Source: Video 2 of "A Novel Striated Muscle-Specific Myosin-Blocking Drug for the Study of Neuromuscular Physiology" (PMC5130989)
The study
The authors dissect mouse diaphragm muscle with its phrenic nerve attached, stimulate the nerve electrically at different rates, and compare electrical responses, contraction and calcium in the muscle fibres. For calcium imaging they use BHC, a myosin inhibitor, to keep the muscle still.

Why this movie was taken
It is the calcium part of the adult experiments. The whole diaphragm comes from adult CAGGS-GCaMP3 transgenic mice, which carry a calcium sensor that gets brighter when calcium in the cytosol rises. Fluorescence is shown in greyscale; the elongated stripes are muscle fibres. Five panels, left to right, show tonic phrenic nerve stimulation at 1, 10, 20, 40 and 100 Hz. Each stimulus train lasts 30 s; the printed clock (red, top right) runs to about 60 s, so the clip also covers time without stimulation. The exact onset of stimulation is not stated. Frames are about 0.2 s apart by the clock. No scale bar is given.

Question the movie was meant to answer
How does the calcium signal in the muscle fibres behave over time at each stimulation rate, and do individual fibres behave alike?

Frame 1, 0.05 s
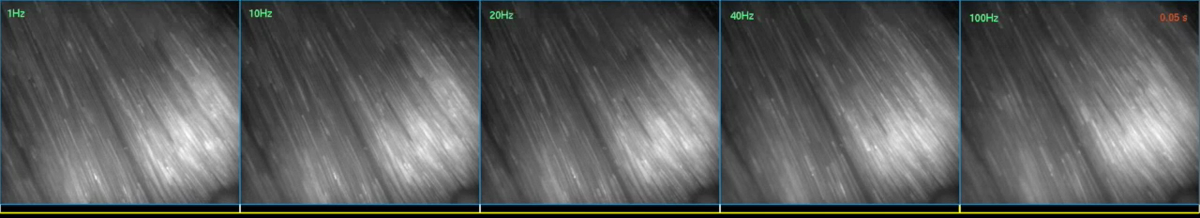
These are the parallel fibres of an adult mouse diaphragm, each a long multinucleate cell normally driven by one phrenic motor axon at a neuromuscular junction. From other work, each nerve impulse releases acetylcholine, the fibre fires an action potential, and voltage sensors in the T-tubules open ryanodine receptors so that calcium leaves the sarcoplasmic reticulum. SERCA pumps then return it. Calcium would normally switch on actomyosin, but BHC blocks myosin, so calcium can be followed with little movement. Raising the rate from 1 to 100 Hz tests when release outpaces reuptake and calcium summates, and whether transmission and release hold up for 30 s. GCaMP3 is too slow to follow each transient faithfully at high rates.

The fibres are probably at rest. All five panels, apparently the same region, show similar dim striping with no increase from 1 to 100 Hz, which argues against a large calcium response already under way, though one frame cannot establish rest. Some fibres and short segments are brighter than their neighbours, and one side of the muscle is brighter in every panel. That shared pattern more likely reflects sensor expression, tissue thickness or illumination than activity, so each fibre has to be judged against its own baseline.

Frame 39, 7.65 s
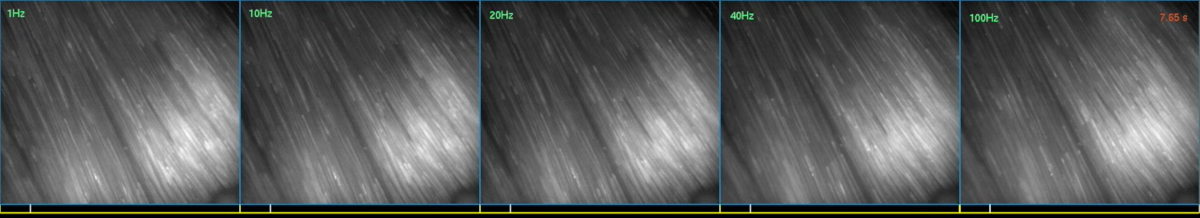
The fibres stay at rest, with resting cytosolic calcium held roughly steady in all five runs. No fibre brightens against its own baseline over these 7.6 s, and the bright fibres and short segments seen at the start keep their places and relative brightness. This strengthens the reading that those differences are not activity. Even the 100 Hz panel is flat, where several seconds of successful transmission should have made calcium summate, so stimulation has probably not begun. A single brief transient at 1 Hz could be missed between the moments compared.

The quiet also fits what is known of adult muscle: spontaneous transmitter release normally gives only subthreshold endplate potentials, so without nerve impulses the ryanodine receptors stay largely closed. No fibre shows a spontaneous wave or flash. The slight, diffuse dimming in the brighter region at 40 Hz is more likely sensor bleaching than falling calcium. These seconds therefore give each fibre a usable baseline.

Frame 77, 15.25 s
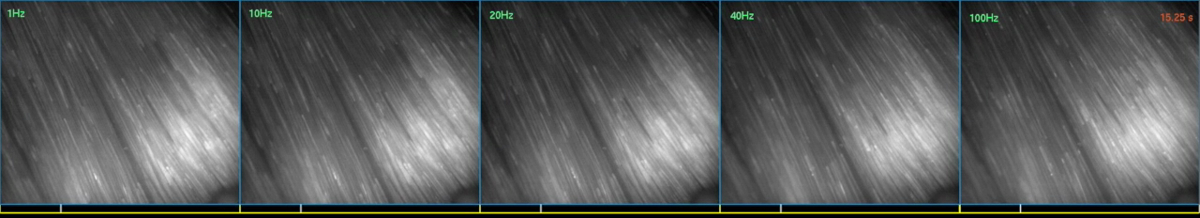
The fibres remain at rest, with no visible calcium rise in any of the five runs up to 15 s. Each fibre in the brighter region keeps its own intensity and its rank among its neighbours, and the short bright segments neither spread along their fibres nor fade, so they are not calcium waves or local release sites. They probably mark stable differences in sensor content or focus.

The silence at 20 to 100 Hz is the strongest evidence that the nerve has not yet been driven. Failed transmission or release could also leave fibres dark, but is unlikely to do so in every fibre and run from the outset. The 1 Hz run is less certain, because brief transients could be missed between the moments compared. The fibres also hold their positions, but that does not yet test the BHC block, since unstimulated muscle would stay still anyway.

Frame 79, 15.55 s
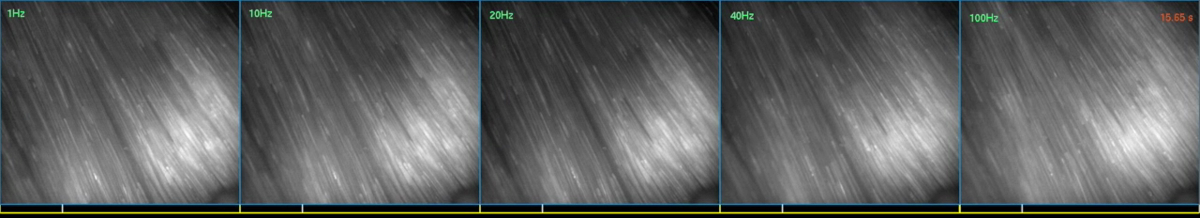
The fibres in four of the five runs have begun releasing calcium, so the phrenic nerve is now probably being driven. At 100 Hz their GCaMP3 signal starts to lift by 15.45 s and is about two thirds of its later plateau by 15.65 s; dark gaps between bright fibres fill in. At 1 Hz the fibres make one brief transient: they brighten by roughly 6% at 15.45 s and are already dimming at 15.65 s, as expected when a single action potential opens ryanodine receptors and SERCA then clears the calcium. At 10 and 40 Hz the fibres rise together, and similarly, by 15.65 s; at 20 Hz they are still at rest. This supports the earlier reading that all had been at rest.

The steep rise at 100 Hz fits summation, since about 20 impulses arrive in 0.2 s. The order among the other runs does not follow rate, because 20 Hz lags 10 Hz, so the separate recordings are probably offset by a fraction of a second.

The rise is widespread but uneven, with some fibres brightening far more than their neighbours, although light from deeper fibres may blur this. Bright landmarks barely move as calcium rises, the first sign that BHC is holding myosin in check.

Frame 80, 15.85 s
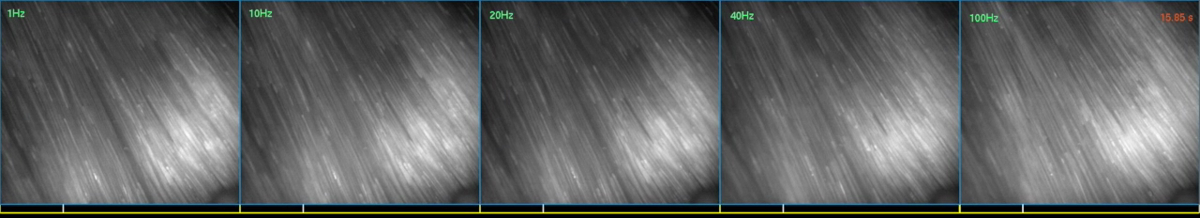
The fibres at 20 Hz have now joined the response, their cytosolic calcium climbing between 15.65 and 15.85 s on the printed clock. Only about four impulses arrive in that time, so each transient has probably not been cleared, or GCaMP3 has not yet dimmed, before the next adds to it. The 10 Hz fibres keep climbing too, almost level with 40 Hz, so summation does not need high rates when the sensor outlasts the gap between impulses. The 100 Hz fibres are close to a plateau. The 1 Hz fibres have nearly finished clearing their first transient. Since 10 Hz rose before 20 Hz, the late start at 20 Hz probably reflects a small offset between recordings, not slower summation.

The fibres do not respond alike. At 20 Hz a broad dark band lightens more than the bright fibres beside it, while other thin dark strips stay dim, and the brightest patch of muscle hardly changes. Some of the "gaps" between fibres are therefore probably fibres with a dim baseline, although out-of-focus light could contribute. Uneven recruitment, transmission or sensor content could explain the difference. Bright segments hold position, so BHC still appears to suppress shortening.

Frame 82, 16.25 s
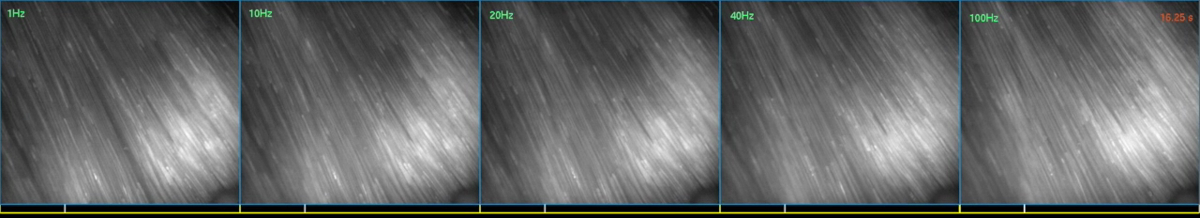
The 20 Hz fibres keep accumulating calcium, so release is probably still outrunning SERCA reuptake about half a second after their rise became visible. Their GCaMP3 signal climbs over both 0.2 s steps, and more dim fibres lighten toward the level of their neighbours. The 10 and 40 Hz fibres climb as well, in shrinking steps, and at 10 Hz the response is now large and sustained, with successive transients merged. The 100 Hz fibres gain little more. They may be nearing a balance between release and reuptake; the image is not clipped, but GCaMP3 itself may be near saturation, which would hide any further rise. The 1 Hz fibres are back at baseline, so at that spacing SERCA has time to clear each transient.

Fibres within the 20 Hz run still differ: the broad dark band has largely filled in, yet narrow dark strips persist beside brightened fibres. Those strips could be weakly responding or unrecruited fibres, low sensor content, or spaces between fibres. Bright segments barely shift, so BHC continues to uncouple calcium from shortening.

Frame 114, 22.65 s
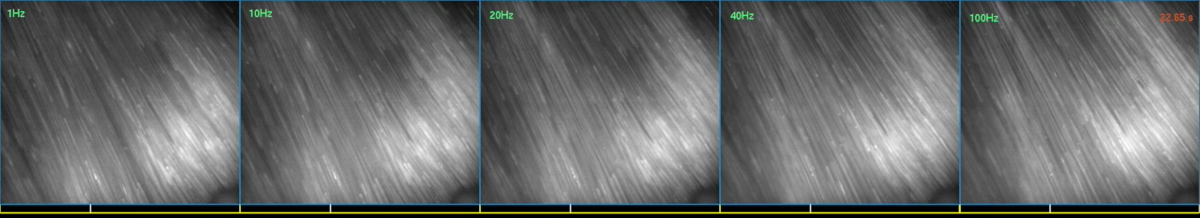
The fibres at 10, 20 and 40 Hz hold their calcium high and load slightly further over these 6 s, so release still matches or exceeds reuptake. In responding fibres the GCaMP3 response grows by about a fifth at 10 Hz and by about two fifths at 20 and 40 Hz. Slower SERCA uptake, filling of buffers such as parvalbumin, or slow sensor equilibration could produce this creep. The 100 Hz fibres gain only about a tenth and have flattened by about 21.5 s. Plateaus at 20, 40 and 100 Hz differ far less than the fivefold range of rates, so GCaMP3 may be close to saturation.

The 1 Hz fibres fire a brief, shared transient about once a second, seven in this interval, each nearly cleared before the next. That regularity ties them to nerve impulses rather than spontaneous release.

Fatigue is not yet general. At 100 Hz only a few thin fibres in the dimmer part of the muscle have lost signal while their neighbours hold or rise. Such early dropouts could be failing junctions, axon branches or muscle membranes; calcium alone cannot separate these.

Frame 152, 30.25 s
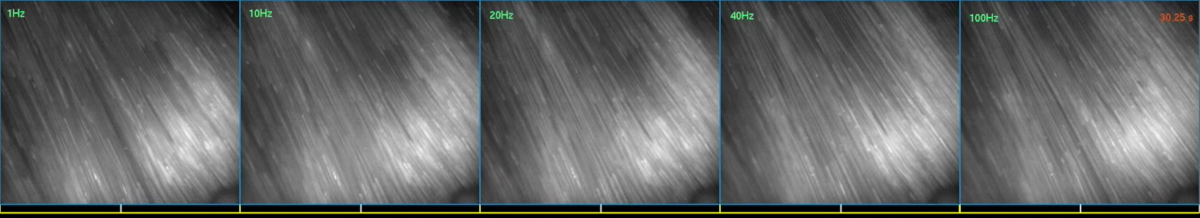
The 100 Hz fibres are now fatiguing: they lose cytosolic calcium under what is probably continued nerve drive, about 15 s into the train. Their mean response stays near its peak until about 24 s, then falls to about 60% of peak by 30.25 s. The loss is scattered in time between fibres. Since SERCA would clear all the fibres together if the train had ended, it supports fatigue. The 40 Hz fibres have barely begun to lose signal; most of their visible dimming late in this interval is a uniform change of the whole panel. The 10 and 20 Hz fibres keep their raised level, and the 1 Hz fibres still give a transient every second, so at this stage the loss depends strongly on impulse rate.

The 100 Hz fibres also fail at different speeds. Some narrow strips drop from 80% to 30% of their response within about 1.5 to 3 s near 28 to 31 s, while neighbours retain most of theirs. Because each fibre has its own junction, this suits transmission or axon branch failure reaching some fibres early. In other rodent work such failure is commoner in fast-fatigable diaphragm units driven above 40 Hz (PMC9650098). Membrane inactivation or reticulum depletion could look the same. Fixed landmarks barely move as calcium falls, consistent with a lasting BHC block.

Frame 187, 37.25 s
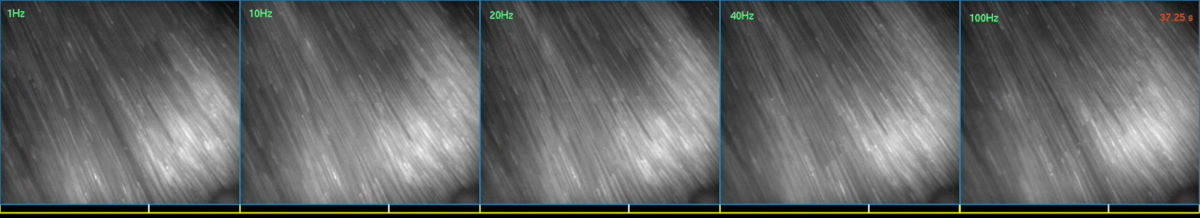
The 100 Hz fibres keep losing calcium, about 22 s into the probable train. Their mean response sinks from about 60% to a third of its peak without a shared abrupt drop, so the train has probably not ended. The 40 Hz fibres now fatigue clearly too, falling from near their peak to about three quarters of it, unevenly from fibre to fibre. The 20 Hz fibres lose only a few per cent, the 10 Hz fibres stay high, and the 1 Hz fibres keep giving one transient per second.

At 100 Hz, fibres bordering the darkest strips dim along their visible length, while some thin neighbours keep about half their response and others are almost back to baseline; none clearly recovers. A permanent all-or-none block in one fibre should darken it within a second or so. The slow fade of most fibres therefore suggests that growing numbers of impulses are skipped, averaged by the slow sensor, or that each action potential releases less calcium. Fibres dropping out at different times could also blur into a smooth decline where their light overlaps. Small bright landmarks stay in place, so contraction remains suppressed.

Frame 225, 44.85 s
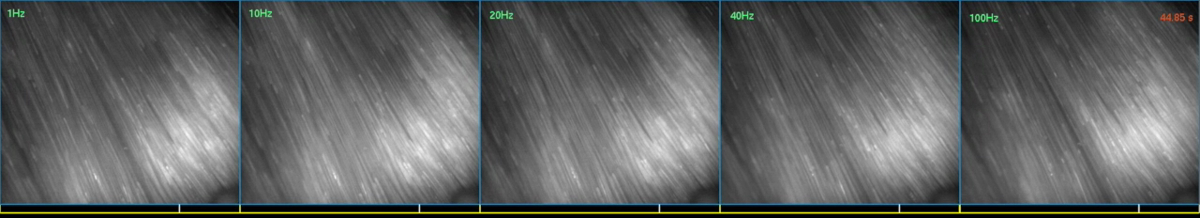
The 40 Hz fibres now lose calcium fastest, so fatigue is catching up with this slower train about 29 s after its probable start. Their mean response sinks gradually from about three quarters to just over half of its peak, and narrow strips beside the brightest fibres darken along their length while some neighbours keep their light. This is the pattern the 100 Hz fibres showed earlier; those are now down to about a fifth and stay patchy. The 20 Hz fibres have begun to tire as well, retaining about three quarters. The 10 Hz fibres stay near their plateau, and the 1 Hz fibres continue one transient per second, which argues against bleaching.

By my estimate the 40 Hz fibres have received nearly 1,200 impulses and the 20 Hz fibres about 600. The 100 Hz train passed those counts at about 12 and 6 s, when its fibres still showed nearly 80% and all of their peak. Impulse count alone therefore does not set the loss; time under drive probably matters too, through vesicle supply, membrane excitability or metabolism. A saturated sensor could, however, hide the earliest loss at 100 Hz. No run shows a sudden collective fall, so the trains have probably not ended, though 30 s is nearly up.

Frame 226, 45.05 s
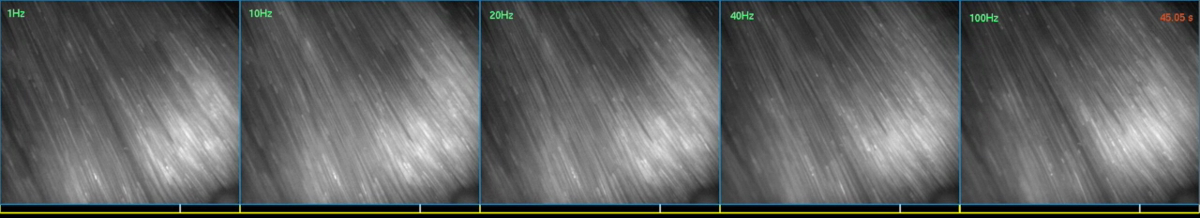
The fibres at 1 Hz are clearing calcium after a single nerve impulse. Over 0.2 s they lose nearly two thirds of this transient, along both bright and dim fibres, and the dark band between them deepens. The fall is quick and shared, unlike the slow, patchy fatigue at 100 Hz. It suits SERCA returning calcium to the reticulum, with the slow sensor stretching out the decay; in beating cardiac myocytes GCaMP3 needs about 0.2 s for 70% of its fall (PMC4630588).

This is the latest of a regular series, about one per second since 15.45 s, each mostly gone within about 0.4 s. The repetition at the stimulus interval argues against a flicker of illumination, and the fibres that light up are those that respond in the faster runs. At this rate transmission shows no evident failure over 30 impulses. The apparent size of the transients drifts up and then down along the train, but frames 0.2 s apart catch different parts of each transient, so a real change in release cannot be read from this.

The faster runs barely change. Fibres at 10, 20 and 40 Hz stay raised and the 100 Hz fibres stay patchy, so there is no collective fall marking the end of the trains. Landmarks hold position, consistent with the BHC block.

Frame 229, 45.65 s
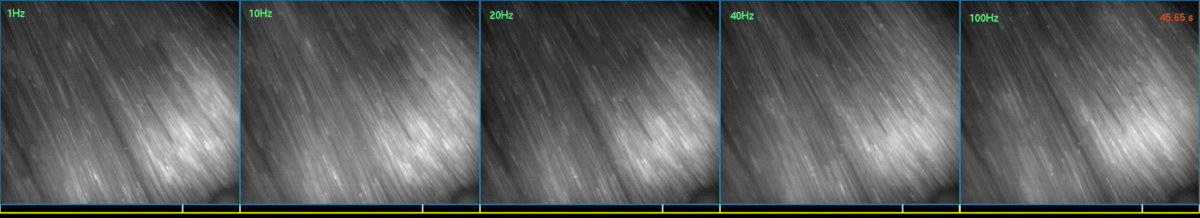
The 20 Hz fibres are clearing calcium together, so the nerve train has probably just ended, close to 30 s after their rise. Their response falls in two large, similar 0.2 s steps and then a smaller one, losing almost nine tenths by 45.65 s, and the broad dark band that filled in at onset reappears. Without new action potentials the ryanodine receptors close, and SERCA and cytosolic buffers lower free calcium; the sensor's slow unbinding also shapes this decay. The fall is quick and shared, unlike fatigue, and shows that these fibres were still responding until the end.

The 10 Hz fibres start the same fall in the last 0.2 s, from a large sustained rise, losing nearly a third of it. The 40 and 100 Hz fibres hardly change, so their trains are probably still running, at levels already reduced by fatigue. The recordings are therefore probably slightly offset in time; slower clearance at the higher rates is less likely, since their signal has not yet begun to drop. The 1 Hz fibres finish clearing their last transient, and the next impulse is not yet due.

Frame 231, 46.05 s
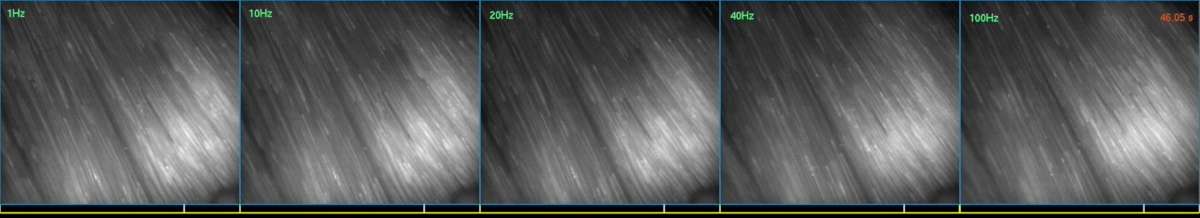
The fibres in the 10, 40 and 100 Hz runs now clear calcium, so nerve drive has probably ended in these too. At 40 Hz the signal falls in two similar steps over 0.4 s; at 10 Hz, already falling, most of the rest goes in the first 0.2 s. At 10 Hz the loss spreads across many neighbouring fibres, and the dark band between the brighter groups returns. Fatigue had been slow and patchy; this rapid, shared loss fits closure of ryanodine receptors followed by SERCA uptake and sensor unbinding.

The 100 Hz fibres also fall, by about three quarters of the response left to them, mainly in the darker half of the muscle. Some of them were therefore still responding until the end, while those that had already dropped out have nothing to lose. The earlier 20 Hz fall probably reflects slight misalignment of the recordings.

The 1 Hz fibres show no new transient, although one is now due about a second after the last, so their train has probably ended as well. Landmarks stay put as calcium falls, consistent with the BHC block.

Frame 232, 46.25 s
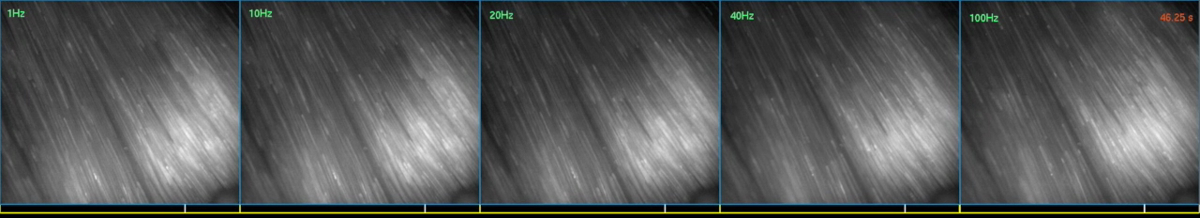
The 40 Hz fibres are still clearing calcium, now in the tail after the probable end of nerve drive. Their GCaMP3 signal slips a little further in 0.2 s, across neighbouring fibres in the dimmer half of the muscle and along the dark band, rather than in selected fibres. That shared loss again fits SERCA and cytosolic buffers lowering free calcium with ryanodine receptors closed, rather than junctions dropping out one by one. The slow sensor probably stretches this tail, so its length is not a direct measure of pump speed.

The other runs change little over this step. The 10 and 20 Hz fibres have already lost most of their raised signal, and the 100 Hz fibres, depleted by fatigue, had less left to lose. The 1 Hz fibres show no convincing new transient. Landmarks at 40 Hz stay in place as calcium falls, so BHC still appears to prevent any visible relaxation movement.

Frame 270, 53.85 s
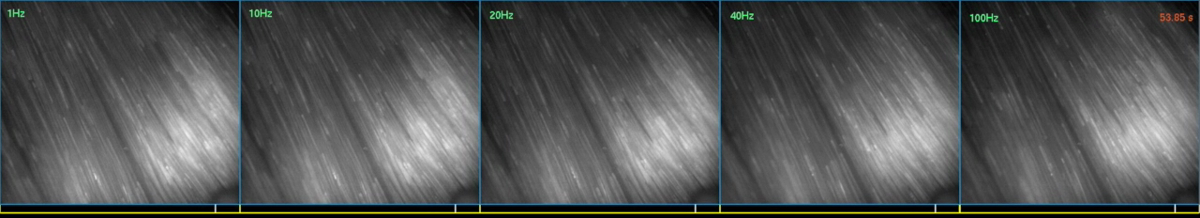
The fibres are essentially at rest about 8 s after nerve drive probably ended. In the 20, 40 and 100 Hz runs the difference between responding fibres and the unresponsive muscle beside them has fallen to a few per cent of its peak or less since the first second after the trains, so SERCA and buffers have removed nearly all the excess calcium. No slow tail is evident even at 100 Hz, although GCaMP3 is a poor guide to small residual rises.

The 100 Hz panel does darken around 50 to 51 s, and the 1 Hz panel near 52 s, but these changes are uniform: bright fibres, dim fibres, muscle that never responded and the field margins all lose about the same amount. That points to background light in those recordings, not calcium.

The 10 Hz fibres keep a faint residue, under a tenth of their response and almost flat over these seconds. Slow return of calcium from buffers or mitochondria could contribute, but small drift in focus or position is as likely. The 1 Hz fibres show no further transient, as expected if their train is over. No fibre flashes spontaneously.

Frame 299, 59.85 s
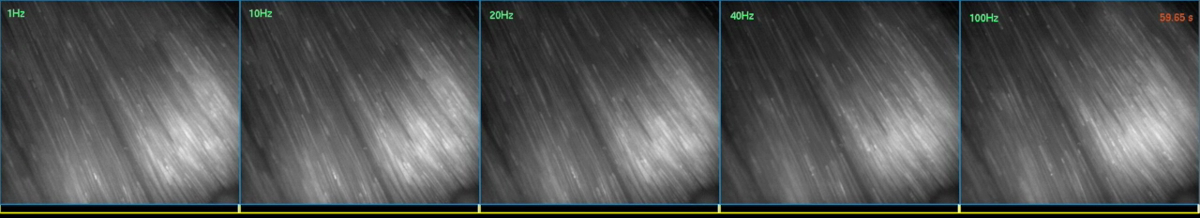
The fibres stay at rest, about 14 s after nerve drive probably ended (printed clock 59.65 s). The responding fibres do not change against unresponsive muscle beside them. The 40 Hz panel dims after about 55 s, and the 1 and 100 Hz panels regain brightness, but each change is shared equally by all parts of the panel, so it reports background light rather than calcium. No run shows a new transient, wave or flash, and bright segments hold their place and rank, so they are stable features rather than activity.

Across the movie, calcium followed the nerve at every rate. The 1 Hz fibres gave 30 separate transients, the 10 Hz fibres a fused rise held throughout, and the 20 Hz fibres a higher plateau that sagged late. The 40 Hz fibres lost almost half of theirs and the 100 Hz fibres four fifths. Largely the same fibres responded at all rates, while the brightest patch of muscle barely did. Fibres clearly differed during fatigue, but calcium alone cannot say whether junctions, membranes or reticulum failed first.

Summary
Each phrenic nerve impulse normally makes a diaphragm fibre fire, opening ryanodine receptors that release calcium from the sarcoplasmic reticulum; SERCA pumps it back. GCaMP3 reports the balance slowly, so closely spaced transients merge.

The fibres stayed at rest until about 15.4 s. Calcium then rose in the 1 and 100 Hz runs by 15.45 s, at 10 and 40 Hz by 15.65 s and at 20 Hz by 15.85 s; this order probably reflects small offsets between recordings. The 1 Hz fibres gave one brief transient per second, 30 in all. From 10 Hz upward transients fused into a large, sustained rise. The 100 Hz fibres peaked near 21.5 s and lost calcium from about 24 s, unevenly; the 40 Hz fibres faded from about 30 s, and the 20 Hz fibres sagged after about 37 s. The 10 Hz fibres held.

Quick, shared falls at 45.25 to 46.25 s probably mark the end of the trains. The responses were nearly gone within about a second; later dimming of whole panels was background light, not calcium. Landmarks barely moved, consistent with the BHC block of myosin.

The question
The movie answers both parts. At 1 Hz calcium returns almost to baseline between impulses, and transients continue to the end (15.45 to 44.85 s). At 10 Hz a fused rise is kept near its plateau. Just before the trains end (44.85 s), the 20 Hz fibres retain about 77% of their peak, the 40 Hz fibres about 55% and the 100 Hz fibres about 19%. Rate therefore sets how well calcium is held more than how high it goes: plateaus at 20, 40 and 100 Hz are similar, possibly because GCaMP3 nears saturation.

Fibres do not behave alike. Largely the same fibres respond at every rate, a broad dark band most strongly, while the brightest patch barely responds. At 100 Hz some strips lose most of their response within about 3 s (28 to 31 s), while others fade over 10 s or more. Overlapping light prevents a full ranking, and the site of failure stays unknown.

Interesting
First, at 100 Hz fading follows whole visible fibre lengths, abrupt in some and slow in others beside them. Failure may act fibre by fibre, at junctions or axon branches, or differ with fibre type; in rodent diaphragm, transmission failure is commoner in fast-fatigable units above 40 Hz (PMC9650098). I am confident of the pattern, not the cause. Direct muscle stimulation during the fade should restore calcium if transmission failed; fibre typing afterwards would test the alternative.

Second, the brightest muscle changes by under a tenth, whereas dim areas brighten by roughly 30 to 40% at 10 to 100 Hz. Those bright fibres may be damaged, supplied by a branch that was not driven, or masked by bright out-of-focus tissue. Direct stimulation, with an endplate and viability stain, would separate these.

Third, fatigue does not follow impulse count alone. After about 1,200 impulses the 40 Hz fibres kept just over half their peak, but the 100 Hz fibres, reaching that count in 12 s, kept nearly 80%. Time under drive may matter too, though sensor saturation could hide early loss at 100 Hz. Trains matched for impulse number, imaged with a fast low-affinity dye, would test this.

